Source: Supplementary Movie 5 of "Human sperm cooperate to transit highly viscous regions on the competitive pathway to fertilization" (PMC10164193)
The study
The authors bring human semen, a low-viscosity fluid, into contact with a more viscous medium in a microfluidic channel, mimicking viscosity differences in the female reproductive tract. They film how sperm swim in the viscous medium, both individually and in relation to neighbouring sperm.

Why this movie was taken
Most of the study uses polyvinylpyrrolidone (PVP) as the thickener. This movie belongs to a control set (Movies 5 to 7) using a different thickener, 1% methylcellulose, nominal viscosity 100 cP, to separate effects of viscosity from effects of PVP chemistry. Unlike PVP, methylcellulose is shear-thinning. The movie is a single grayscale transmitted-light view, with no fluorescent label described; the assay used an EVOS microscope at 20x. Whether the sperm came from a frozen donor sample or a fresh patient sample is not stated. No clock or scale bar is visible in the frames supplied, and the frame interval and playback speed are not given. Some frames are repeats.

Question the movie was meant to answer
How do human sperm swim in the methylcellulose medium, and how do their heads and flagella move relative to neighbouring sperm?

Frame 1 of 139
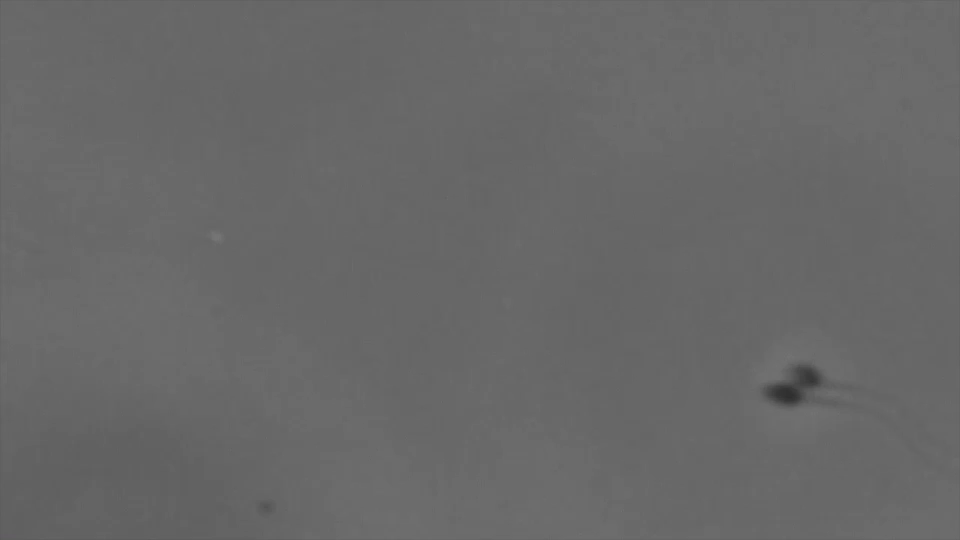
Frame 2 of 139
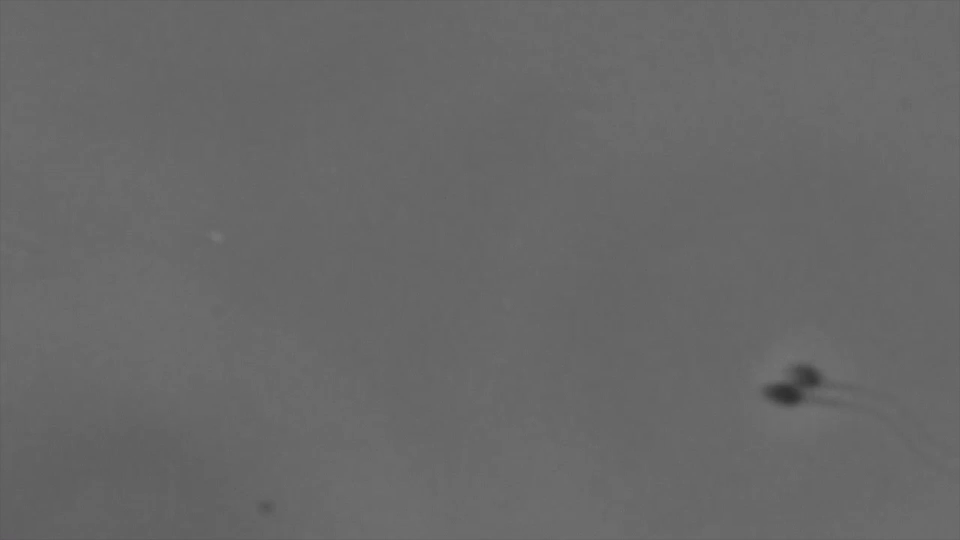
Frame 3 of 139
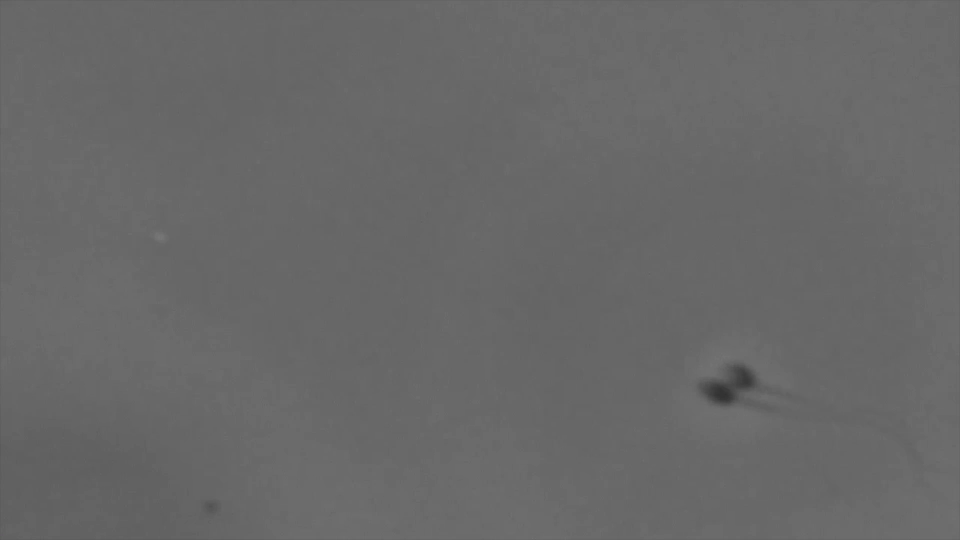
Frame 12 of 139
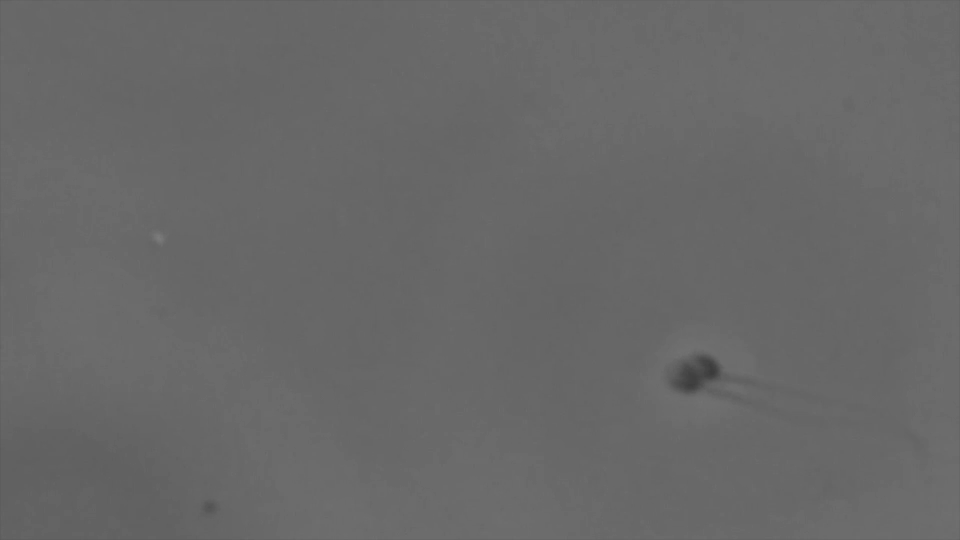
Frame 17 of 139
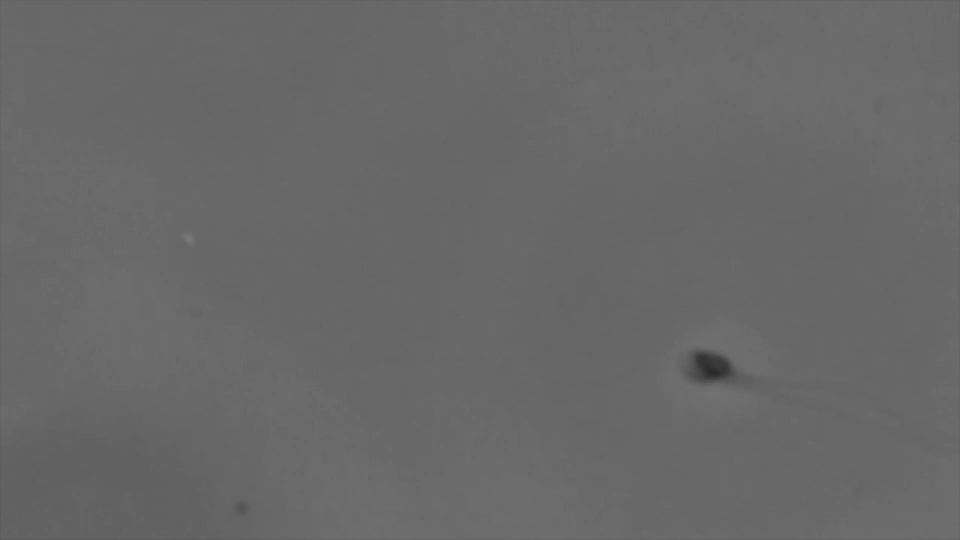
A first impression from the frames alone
Each head may spin about its own axis faster than the two cells orbit each other. Seen: the leading head looks narrow and dark near frames 1-3, 27-28, 62-64, 84 and 113-119, about every 28 frames. The two cells stack at about frames 17, 64 and 113, about every 48 frames. Edge-on views therefore fall at different orbit phases: before and well after the second stack, during entry to the third, with none clear after the third up to frame 139. Known: a flattened head looks edge-on twice per full spin, and a pair stacks in projection twice per orbit. Inference: each cell spins roughly 1.7 times for each pair orbit. The earlier notes treated the roll as a shared half turn with a lag. A spin-orbit mismatch would explain why the pair opens differently after each stack. It would also make the facing surfaces keep changing, which argues against a fixed adhesive patch and favours fluid coupling or sliding contact. The count is small, profiles inside stacks are ambiguous, and rocking is not excluded.

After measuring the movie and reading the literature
Sperm heads turn within some swimming pairs
In two of four filmed pairs of human sperm, the flat heads turned relative to each other while the cells swam joined, and in one of these pairs each head seemed to turn about 1.6 times for each time the cells circled each other, but one other pair looked rigid and one almost stopped rolling.

The claim needs continuous spin, a true orbit and unlocked timing. The first two cannot be tested in a 2D movie, and the third came out undecided. What follows is narrower than the first reader's title.

A human sperm head is flat, so it darkens and narrows when edge-on. In Movie 5 two heads exchange sides at about frames 21, 69 and 119, a half-orbit near 50 frames. The leading head is edge-on near 28, 63, 86 and 117, the trailing head near 18, 53, 79 and 110: four events each, every 29-30 frames, or 1.62-1.69 turns per orbit. Darkness rises as width falls, which suggests turning rather than blur.

Four signals were tested and two agree. Trailing darkness and leading width prefer 29.75 frames; leading darkness prefers the half-orbit, and trailing width has no clear period. Automatic peaks did not recover all events, intervals are uneven, tail shape gave no clock, and four events per cell cannot reject locking at once or twice per half-orbit.

Other pairs divide. In Movie 7 the heads twice pass from edge-on to face-on while staying side by side, which a rigid pair would not do. In Movie 2, in PVP, the pair alternates between a face-on stack and edge-on neighbours, as a rigid face-to-face pair would. In Movie 6 the tandem pair nearly stops rolling for about 90 frames. Relative turning is thus seen in 2 of 4 pairs, and a ratio in 1 of 4. Nine of 11 tracked single sperm flicker at 16-42 frames, a range that includes the Movie 5 pair.

The best explanation for Movie 5 is that each cell keeps its own roll while the pair revolves more slowly. Rotating human sperm all turn one way, and neighbouring driven colloids orbit each other. That link is inferred. Rocking, 2:1 locking and side-to-side crossing remain possible. Fluid coupling, sliding contact and a flexible tether cannot be separated.

The source paper reports reduced rolling in groups and, for Movie 8, near identical rolling frequencies with heads rotating about the contact point. Its four figures, methods and supplementary text show no spin-against-orbit comparison, and my searches found none for sperm. What is left as new is a small one: pairs differ in whether heads turn within the pair, and one pair suggests unequal spin and orbit rates. Fast 3D imaging of many pairs would decide.

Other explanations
1. Rocking or intermittent flips (about 25%): fits uneven intervals, the Movie 6 pair that stops rolling, and the 36% of non-capacitated sperm that did not rotate in viscous medium; against it, regular flicker in most single cells and one conserved direction among rotating cells. 2. Edge-on views locked to the orbit at 2:1 (about 15%): four A events in two half-orbits fit; resultants 0.36 and 0.31 neither support nor exclude it. 3. Rigid pair, spin equals orbit (about 5% for Movie 5): predicts one edge-on view per 50 frames at fixed phase, and A darkness does prefer that period; disfavoured by A being edge-on at 28, 63, 86 and by heads both face-on when side by side (f39-49) and overlapping as wide rings at f67-74. It is the simplest reading of the Movie 2 pair. 4. Focus or overlap artefact (about 5%): affects darkness near stacks, but heads also narrow to a spindle outside them. 5. No true orbit, only side-to-side crossing in projection: not excluded; relative turning would stand but the ratio would lose its meaning.

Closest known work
Nearest opened: PMC10164193 (source), near identical rolling of group members with heads rotating about the contact point. New here: separate timing of head turning and side exchange in one pair, and pairs that differ (2 of 4 turn within the pair). PMC10729817 (opened): 409 single human sperm; those that rotate all turn one way, also in viscous medium; no pairs. PMC10336088 (opened, passages): neighbouring driven colloids orbit according to their spins and slow by up to 35%; not cells. PMC6197292 (opened, one passage): model of human sperm clustering in methylcellulose; that passage treats rotation in the swimming plane only. Abstract only: PMC4667638 (2D slither mode near surfaces), PMC9790903, PMC4354980, PMC11809349, PMC8387022 (rolling of single sperm).

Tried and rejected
First two-ellipse fit gave no output, replaced by; its values inside stacks are not used. Tail waviness as a roll clock looked good by eye but failed when measured. Two-ellipse fit of the Movie 7 pair gave no usable orbit period; its darkness fits 28.0 (R2 0.39) and 56.5 frames (0.41), so it does not choose. Phase-locking resultants and automatic peaks did not confirm the eye-picked timing. Movie 2 was tested as a further pair and went against generality. Handedness not attempted: 2D images cannot give it.

